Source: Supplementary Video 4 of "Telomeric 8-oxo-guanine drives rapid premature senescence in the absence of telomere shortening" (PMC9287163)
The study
The authors use a light-activated tool to make the oxidised base 8-oxo-guanine only at telomeres in cultured human cells, and test how the cells respond. A fluorogen-activating peptide fused to the telomere protein TRF1 binds a dye (MG2I), which makes singlet oxygen under 660 nm light.

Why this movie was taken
It is one of several live recordings used to follow nuclei and their DNA in single cells after the damage. The cells are hTERT-immortalised BJ human fibroblasts expressing FAP-TRF1, given 5 min of dye plus light. Red is a tagged histone H2B marking nuclear DNA (H2B-mCherry in the methods, H2B-RFP in the results). Left: red over transmitted light (DIC); right: the same field, red only. 20x objective; no scale bar. The printed clock runs from about 7 h 17 min to 13 h 17 min; its zero is not defined. The methods state one frame every 4 min; the distinct-frame count suggests about 5 min.

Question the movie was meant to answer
What, if anything, happens to the nuclei and their DNA over several hours after this treatment, and does it involve cell division?

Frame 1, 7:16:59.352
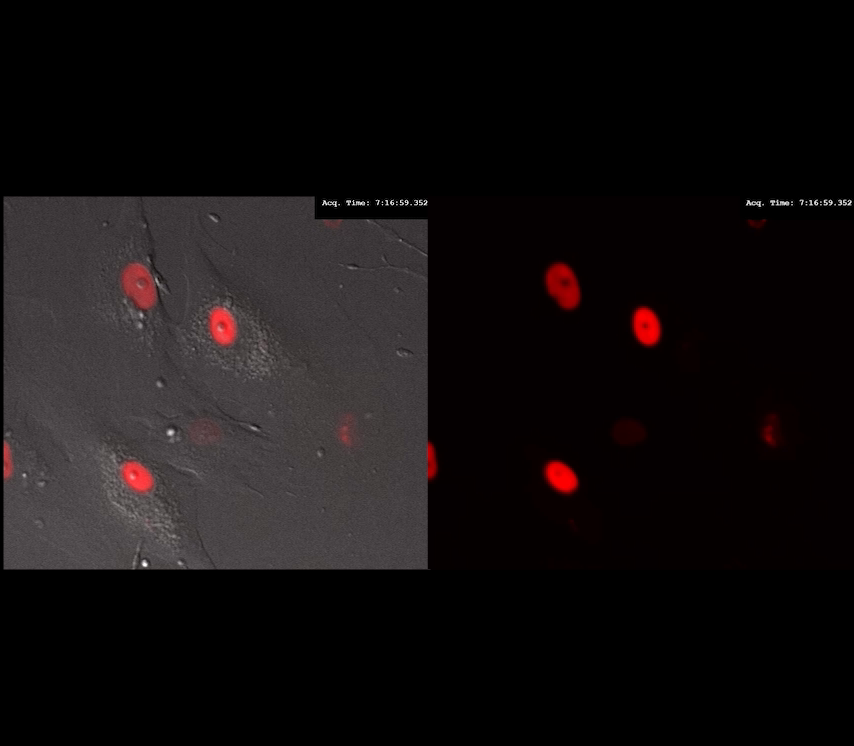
These are flat, spread human fibroblasts, each with its genome in one nucleus, and H2B, a core histone wrapped by DNA, reports how that chromatin is shaped and packed. Telomeres, the TTAGGG repeats capping each chromosome, are bound by TRF1 as part of shelterin, which keeps chromosome ends from being read as breaks. Because FAP-TRF1 sits there, dye plus light makes singlet oxygen locally, and it preferentially oxidises guanine. Telomerase (hTERT) keeps these cells from ageing through gradual telomere shortening, so the experiment can ask whether the lesion itself disturbs the nucleus, and whether any change needs mitosis. Telomeres and 8-oxo-guanine are not visible here.

The clearly labelled cells are in interphase: their nuclei are smooth-edged ovals with no condensed chromosomes, and the dark spot in several is probably a nucleolus, where H2B is sparse; in the larger nucleus it matches a round body in DIC. The cells remain attached, with granular cytoplasm, probably organelles and vesicles, around the nucleus. That larger, dimmer nucleus covers about 1.3 times the area of its neighbours and is shallowly notched on the side where refractile granules lie. Differences in brightness probably reflect mostly H2B expression, so they cannot be read as DNA content. A very faint, smooth oval is probably a nucleus expressing little H2B. A separate weak, patchy signal lacks a nuclear outline and could be autofluorescent material or a damaged cell. No micronuclei are evident at this resolution.

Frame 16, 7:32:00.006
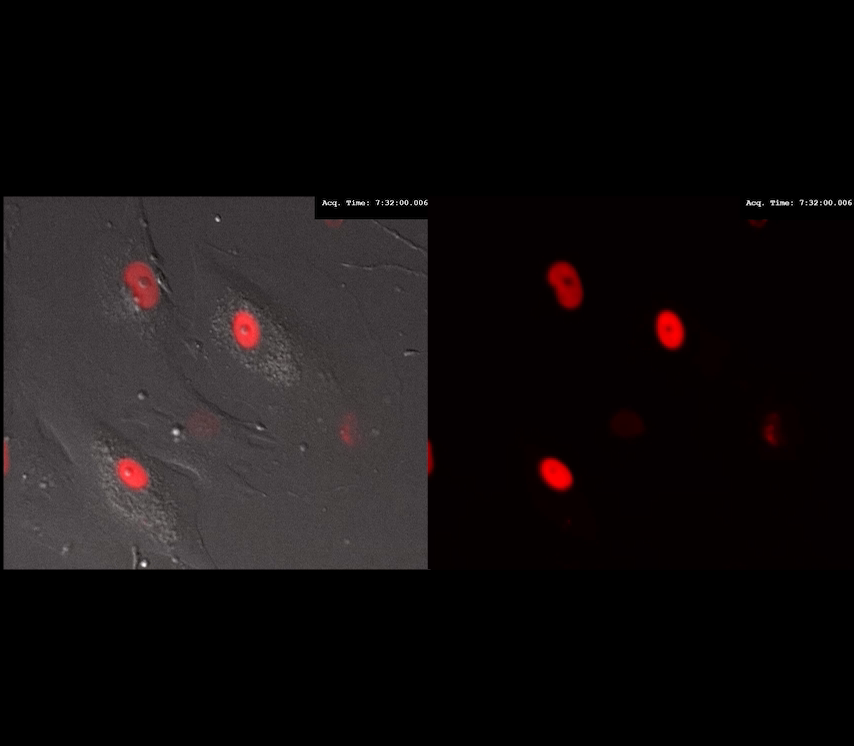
One fibroblast is crawling. Its nucleus and surrounding granular cytoplasm move together and steadily, by roughly half a nuclear length in 15 minutes, while its neighbours barely shift. This is therefore cell migration rather than the nucleus sliding within a stationary cell. In other fibroblasts, actomyosin contraction and LINC-complex links between the cytoskeleton and nuclear envelope carry the nucleus along, and the same probably applies here. The cell's motility machinery and its adhesion to the dish are evidently still working.

The larger, dimmer nucleus becomes more indented, its shallow notch deepening into a kidney shape with granular cytoplasm lying against it. Cytoskeletal pressure or a locally soft lamina could cause this. One such cell cannot tie it to telomere damage, since untreated fibroblast nuclei also fold.

The H2B-marked chromatin otherwise stays diffuse and the probable nucleoli persist, so the clearly labelled cells remain in interphase. No chromatin fragment has visibly separated from a nucleus.

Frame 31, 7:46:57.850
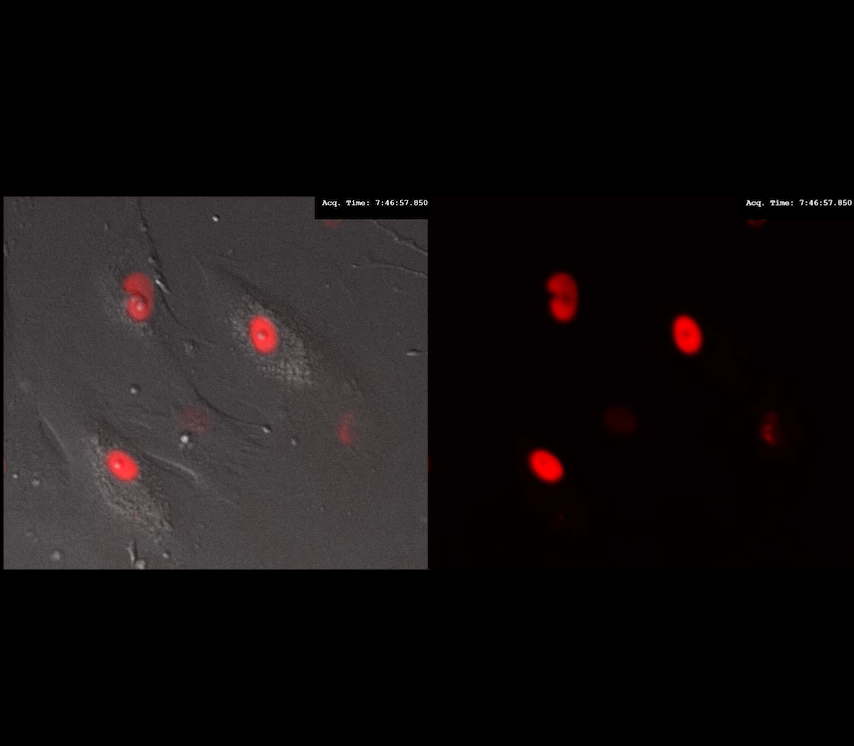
The indented nucleus is folding around refractile granules in its own cytoplasm. Its notch narrows into a cleft over 15 minutes, leaving two unequal lobes joined by a broad band of H2B-marked chromatin along the opposite side. In DIC two refractile granules, with granular cytoplasm behind them, reach the cleft by about 7:42 and then lie over the nucleus. They barely move relative to the dish, whereas the nucleus advances about a quarter of its length toward them, so the nucleus seems to be driven onto the granules. That makes local pressure from cytoplasmic bodies on a compliant lamina a likely cause of the fold, although whatever moves the nucleus, probably the cytoskeleton, supplies the force. The probable nucleolus beside the cleft becomes less distinct, perhaps because folding displaces it.

The chromatin neither condenses nor separates, so this is interphase remodelling, not mitosis, and no micronucleus has formed. Whether telomere damage contributes remains open.

The crawling fibroblast advances by about 0.4 nuclear lengths, its granular cytoplasm still travelling with the nucleus. The indented nucleus and the other bright one shift in different directions, which points to independent cell movements rather than stage drift. Both bright nuclei stay smooth and oval, so displacement alone does not deform a nucleus here.

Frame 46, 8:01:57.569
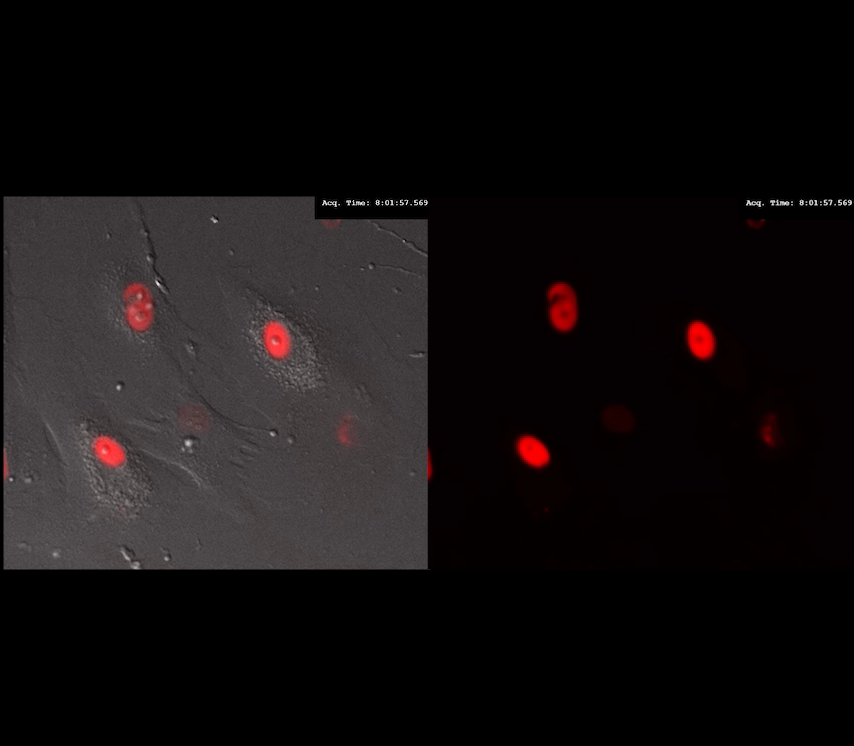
The indented nucleus folds further as it moves over the refractile granules, and the cleft becomes a curved pocket. The smaller lobe hooks around it, its tip approaching the larger lobe, while chromatin still joins the lobes along the far side. One granule now sits at the inner end of the H2B-poor pocket and a second lies close to the far margin. The granules hardly move relative to the dish while the nucleus advances about 0.2 of its length, so they cross it from the notched side toward the opposite side. The pocket is therefore probably an imprint of cytoplasm and granules, either infolded or pressed against one face of the nucleus, which 20x cannot separate.

The probable nucleolus is visible again as a round body in DIC, deeper in the larger lobe, with a shallower H2B dip than before. Its earlier fading was more likely displacement by the incoming granules than disassembly. With chromatin still uncondensed, this continues to be interphase remodelling, and nothing has detached as a micronucleus.

Both bright-nucleus fibroblasts now migrate in different directions, by about a third to half a nuclear length, carrying their granular cytoplasm along. Their nuclei stay oval, so strong folding remains specific to one cell among those clearly followed.

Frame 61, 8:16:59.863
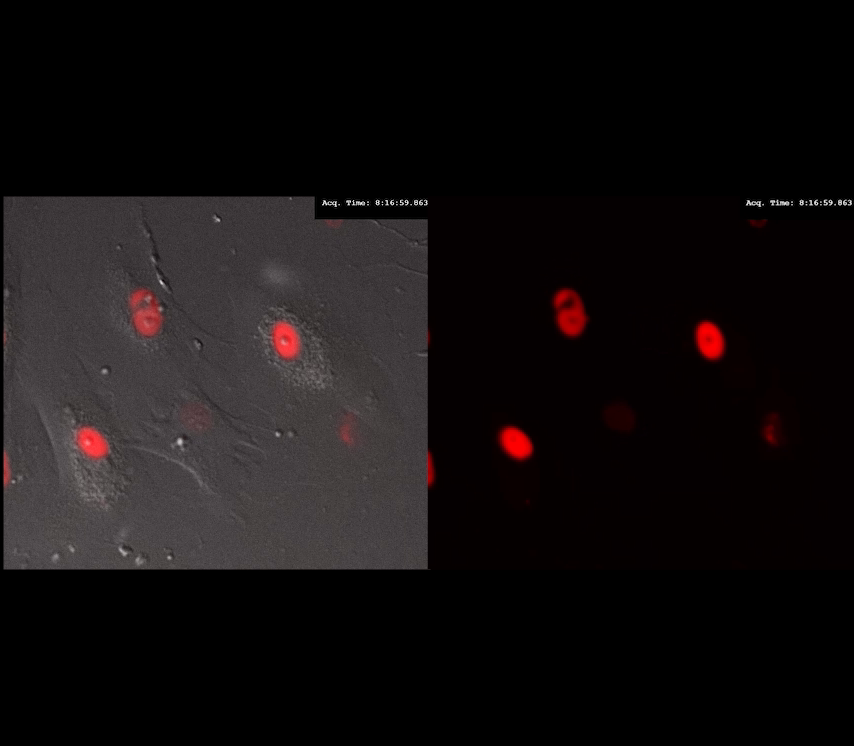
The folded nucleus now herniates. By about 8:07 a small, dim bud of H2B-marked chromatin has emerged from the larger lobe, on the side opposite the cleft mouth, and it keeps its site while the nucleus shifts. This persistence argues against flicker. The bud appears beside the place where one refractile granule, having crossed the nucleus, reaches that margin; the granule is at the edge by about 8:12. Local strain as cytoplasmic cargo presses out on this side could therefore have helped, though one coincidence is not proof and lamina damage is not visible here. Mechanically, the bud resembles a nuclear bleb: in other cells, pressure or cytoskeletal pulling pushes chromatin out where the lamina is thin or broken. The bud still touches the nucleus, so it is not yet a micronucleus. In HeLa cells under replication stress, 43% of nuclear buds arose by protrusion from interphase nuclei, but conversion to micronuclei was rare (PMC2851613).

The smaller lobe also closes over the cleft mouth, leaving an H2B-poor pocket almost ringed by chromatin around the other granule. Chromatin elsewhere remains diffuse and the cell stays spread.

The two bright-nucleus fibroblasts keep migrating with smooth, oval nuclei, so budding is confined to the already deformed nucleus among those clearly followed.

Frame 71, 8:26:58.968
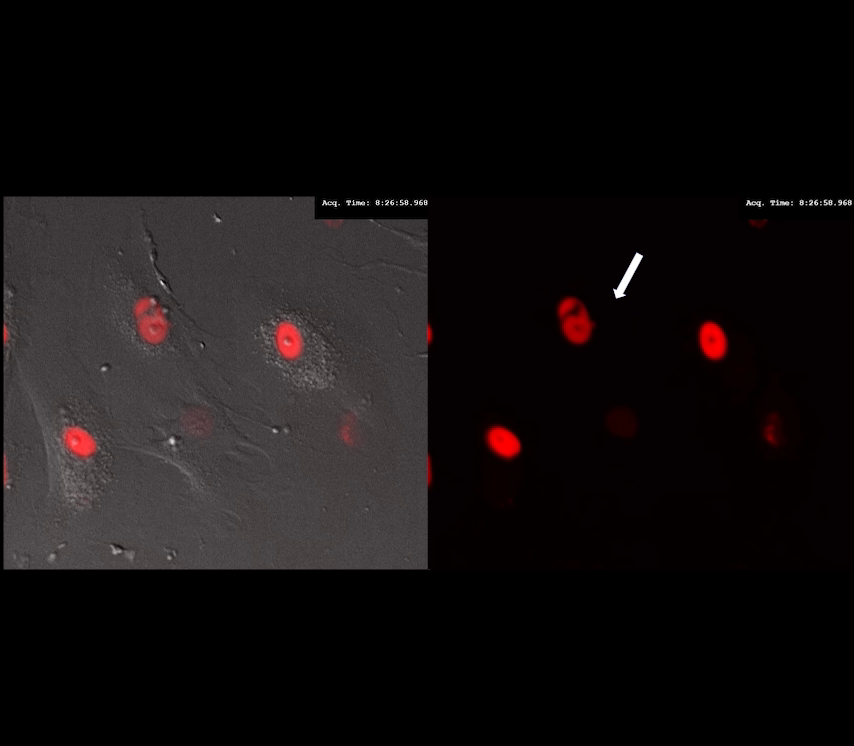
The herniation is stable and growing slightly. Over ten minutes the bud of H2B-marked chromatin stands out further from the larger lobe, from about 0.04 to 0.055 nuclear lengths, at the same site even as the whole nucleus moves, and the authors' arrow now points toward it. A bulge that neither retracts nor wanders suggests a lasting local weakness in the envelope, or a sustained pull there, rather than passing pressure. Its dimness probably reflects a small, thin amount of chromatin; in other cells, blebs hold DNA at about half the density of the nuclear body, while their lamin B1 varies and falls mainly after rupture (PMC11883270). Neither can be tested here. The bud remains attached, so it is still not a micronucleus.

The granule that lay in the pocket also reaches the bud's side of the nucleus, at the edge of the smaller lobe, by 8:22 to 8:27. The chromatin rim there thins at the same time. The lobes stay joined, with diffuse chromatin and a probable nucleolus, so the cell is budding in interphase, without mitosis.

One bright-nucleus fibroblast crawls about a third of a nuclear length while the other barely moves, and both nuclei stay smooth. Migration alone therefore does not explain the bud.

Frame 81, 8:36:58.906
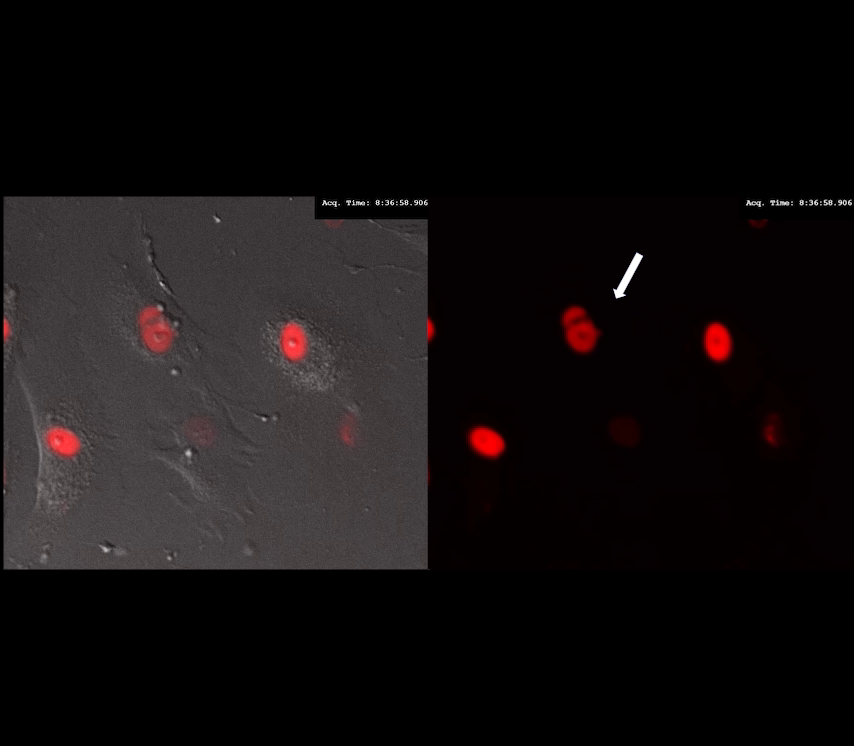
The folded nucleus is opening its cleft on the bud's side. The H2B-poor pocket narrows within about five minutes from a rounded space to a slit, and the chromatin rim on the bud's side thins to a waist, while the original notch mouth on the other side fills in with chromatin. The cleft has thus changed sides. In DIC the two refractile granules have moved off that bud-side margin, with granular cytoplasm following them across the slit. The simplest reading is that the nucleus is moving past a clump of cytoplasm, closing behind it and giving way ahead of it; an infolding and an imprint on one face of the nucleus cannot be separated at 20x. The lobes do not move apart, so this is not nuclear fission.

The bud keeps its site on the larger lobe and grows slightly as the nucleus shifts by about a fifth of its length. It neither retracts nor tears off while its nucleus is reshaped, and remains a bleb-like herniation rather than a micronucleus. Diffuse chromatin and a distinct probable nucleolus keep the cell in interphase.

One bright-nucleus fibroblast crawls about 0.4 nuclear lengths with its nucleus still smooth, so its motility persists without deforming it.

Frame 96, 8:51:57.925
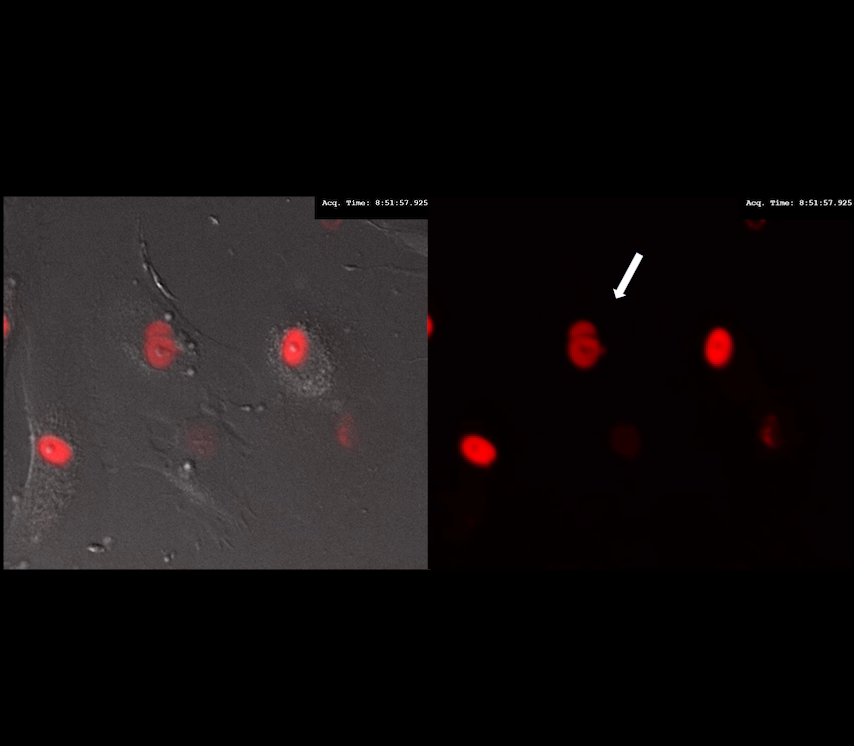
The herniation is lengthening into a pointed protrusion. Over 15 minutes the H2B-marked bud projects further from the larger lobe, from about 0.06 to 0.08 nuclear lengths, with most of the change by about 8:47. It stays attached through a broad base as the nucleus moves and turns by about 15 degrees. A tapered tip fits chromatin drawn out by a local pull better than a rounded, pressure-inflated bleb, though 20x cannot settle this. Granular cytoplasm that had lain in the slit now sits outside the nucleus, beside the bud, but traction is not shown. Without a neck or gap, the bud is still not a micronucleus.

As that cytoplasm leaves, the slit shortens to a thin arc open only on the bud's side. The nucleus becomes slightly rounder and covers about 3% more area with unchanged total H2B signal, so it is probably opening out and flattening rather than stacking its lobes, and fission is not under way. A faint H2B-poor streak begins to run from the dark spot toward the bud. Diffuse chromatin shows that the bud is growing in interphase.

The bright nuclei shift or turn modestly without budding.

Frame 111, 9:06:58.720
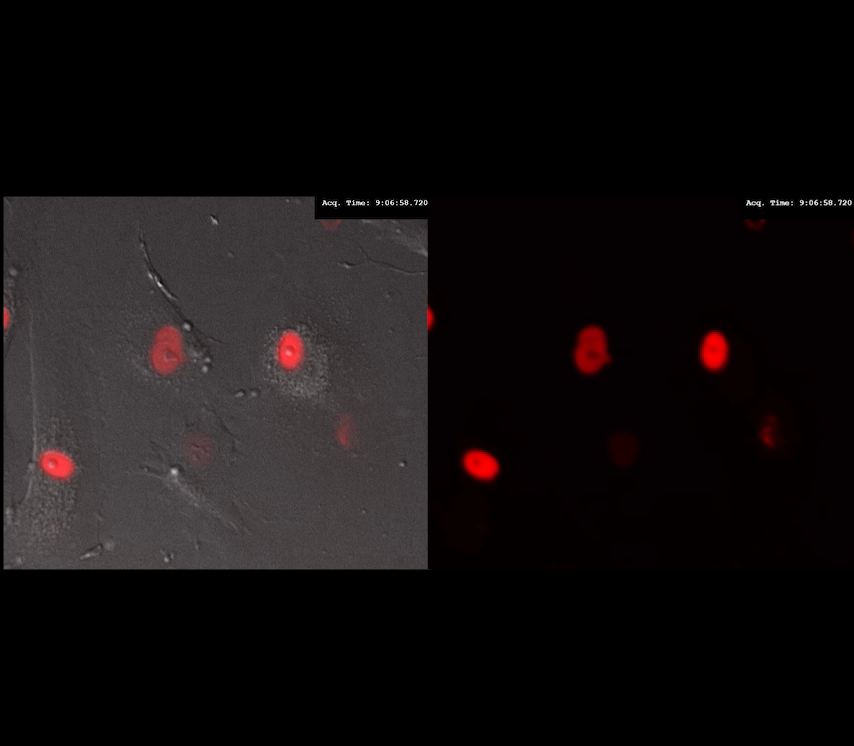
The folded nucleus is smoothing back towards a single body, while its herniation persists. The slit on the bud's side closes within about five minutes, leaving a faint arc between the lobes and a shallow waist opposite. The nucleus covers about 4% more area while its total H2B signal stays the same, so the lobes are probably unfolding and flattening as the cytoplasm that crossed them clears; sliding into fuller overlap would shrink and brighten it. Fission becomes less likely still.

The bud keeps its site and pointed shape, but its tip now angles away from the smaller lobe. Because it outlasts the deep fold, ongoing folding is probably not needed to sustain it, which fits a lasting envelope weakness or a local tether. Meanwhile the dark spot deepens and an H2B-poor streak widens from it toward the bud's base, linking the two. The refractile bodies now lie outside on the bud's side and travel in the same direction as the nucleus, so they probably belong to this cell, though traction remains unproven.

Diffuse chromatin and an attached bud mean no mitosis and no micronucleus yet. One bright-nucleus fibroblast crawls about 0.4 nuclear lengths, its nucleus still smooth.

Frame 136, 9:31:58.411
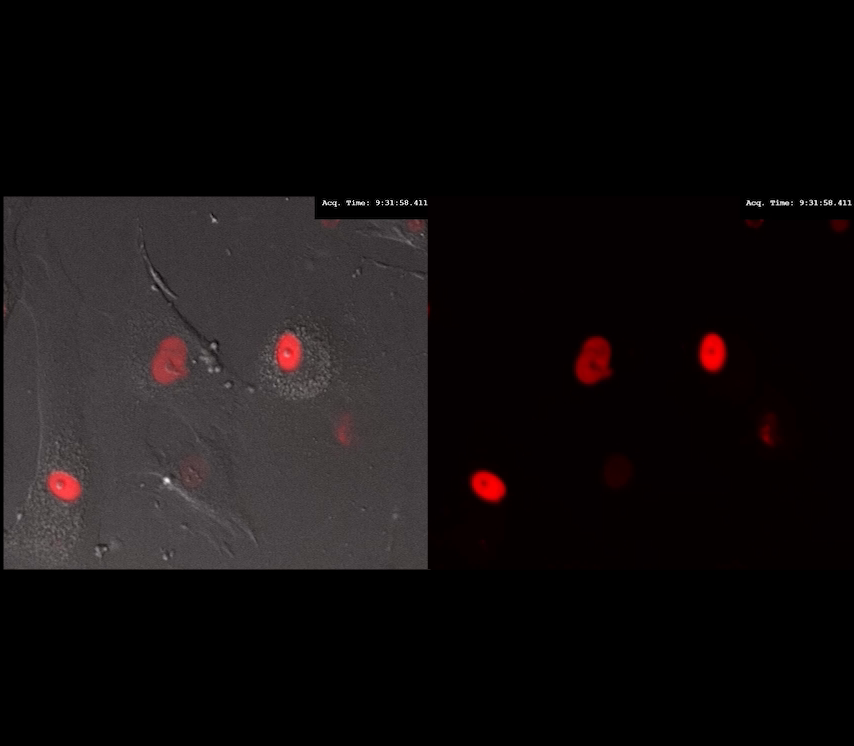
The herniation persists for another 25 minutes, still broad-based and pointed, without detaching or clearly retracting. It keeps its place on the larger lobe as the nucleus moves about a fifth of its length and turns, again favouring a lasting envelope weakness or local tether. The H2B-poor streak from the dark spot deepens and now reaches the bud's base, and a matching ridge appears in DIC, so it is a real structure rather than patchy labelling. It could be a crease in the envelope or material drawn out from the probable nucleolus.

A faint H2B-poor band also broadens across the smaller lobe, so the fold is probably relaxed or tilted, not gone. The refractile bodies drift away from the bud without it lengthening, which weakens the idea that they pull on it.

One bright-nucleus fibroblast crawls about half a nuclear length. In the other, granular cytoplasm redistributes around a nearly stationary nucleus. Both nuclei stay smooth, and no clearly followed cell enters mitosis.

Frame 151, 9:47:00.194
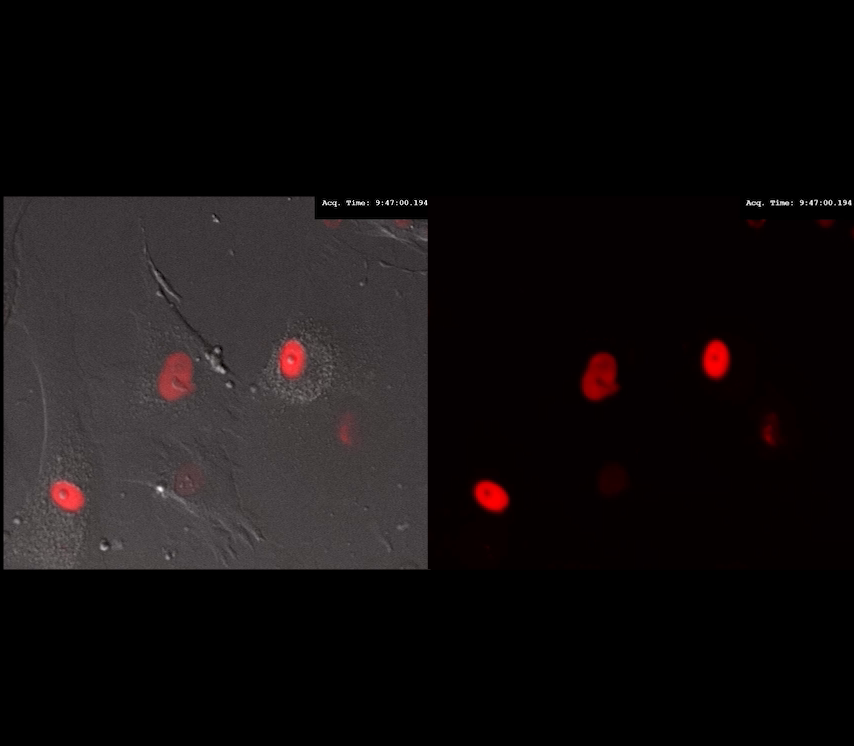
The herniated nucleus holds its bud and the crease beside it for another 15 minutes with little change. The H2B-poor streak runs from the dark spot into the bud's base at steady contrast and travels with the nucleus, with a continuous ridge along the same line in DIC. The dark spot descends from the round, nucleolus-like body seen before budding, so spot and streak together may be an envelope infolding that reaches the nucleolus; in other cells, tubular invaginations of the nuclear envelope often contact nucleoli (PMC9243388). Nucleolar material drawn toward the bud, or a chromatin-poor channel within a bleb, would look similar at 20x.

The nucleus moves about a third of its length, away from the refractile bodies, yet the bud neither lengthens nor retracts, further evidence against their pulling on it. The H2B-poor band across the smaller lobe also persists, so the fold remains.

The bright nuclei move less, in a broadly similar direction, while dish debris does not follow, so this is cell movement rather than stage drift. They stay smooth, with no mitosis or detached micronucleus.

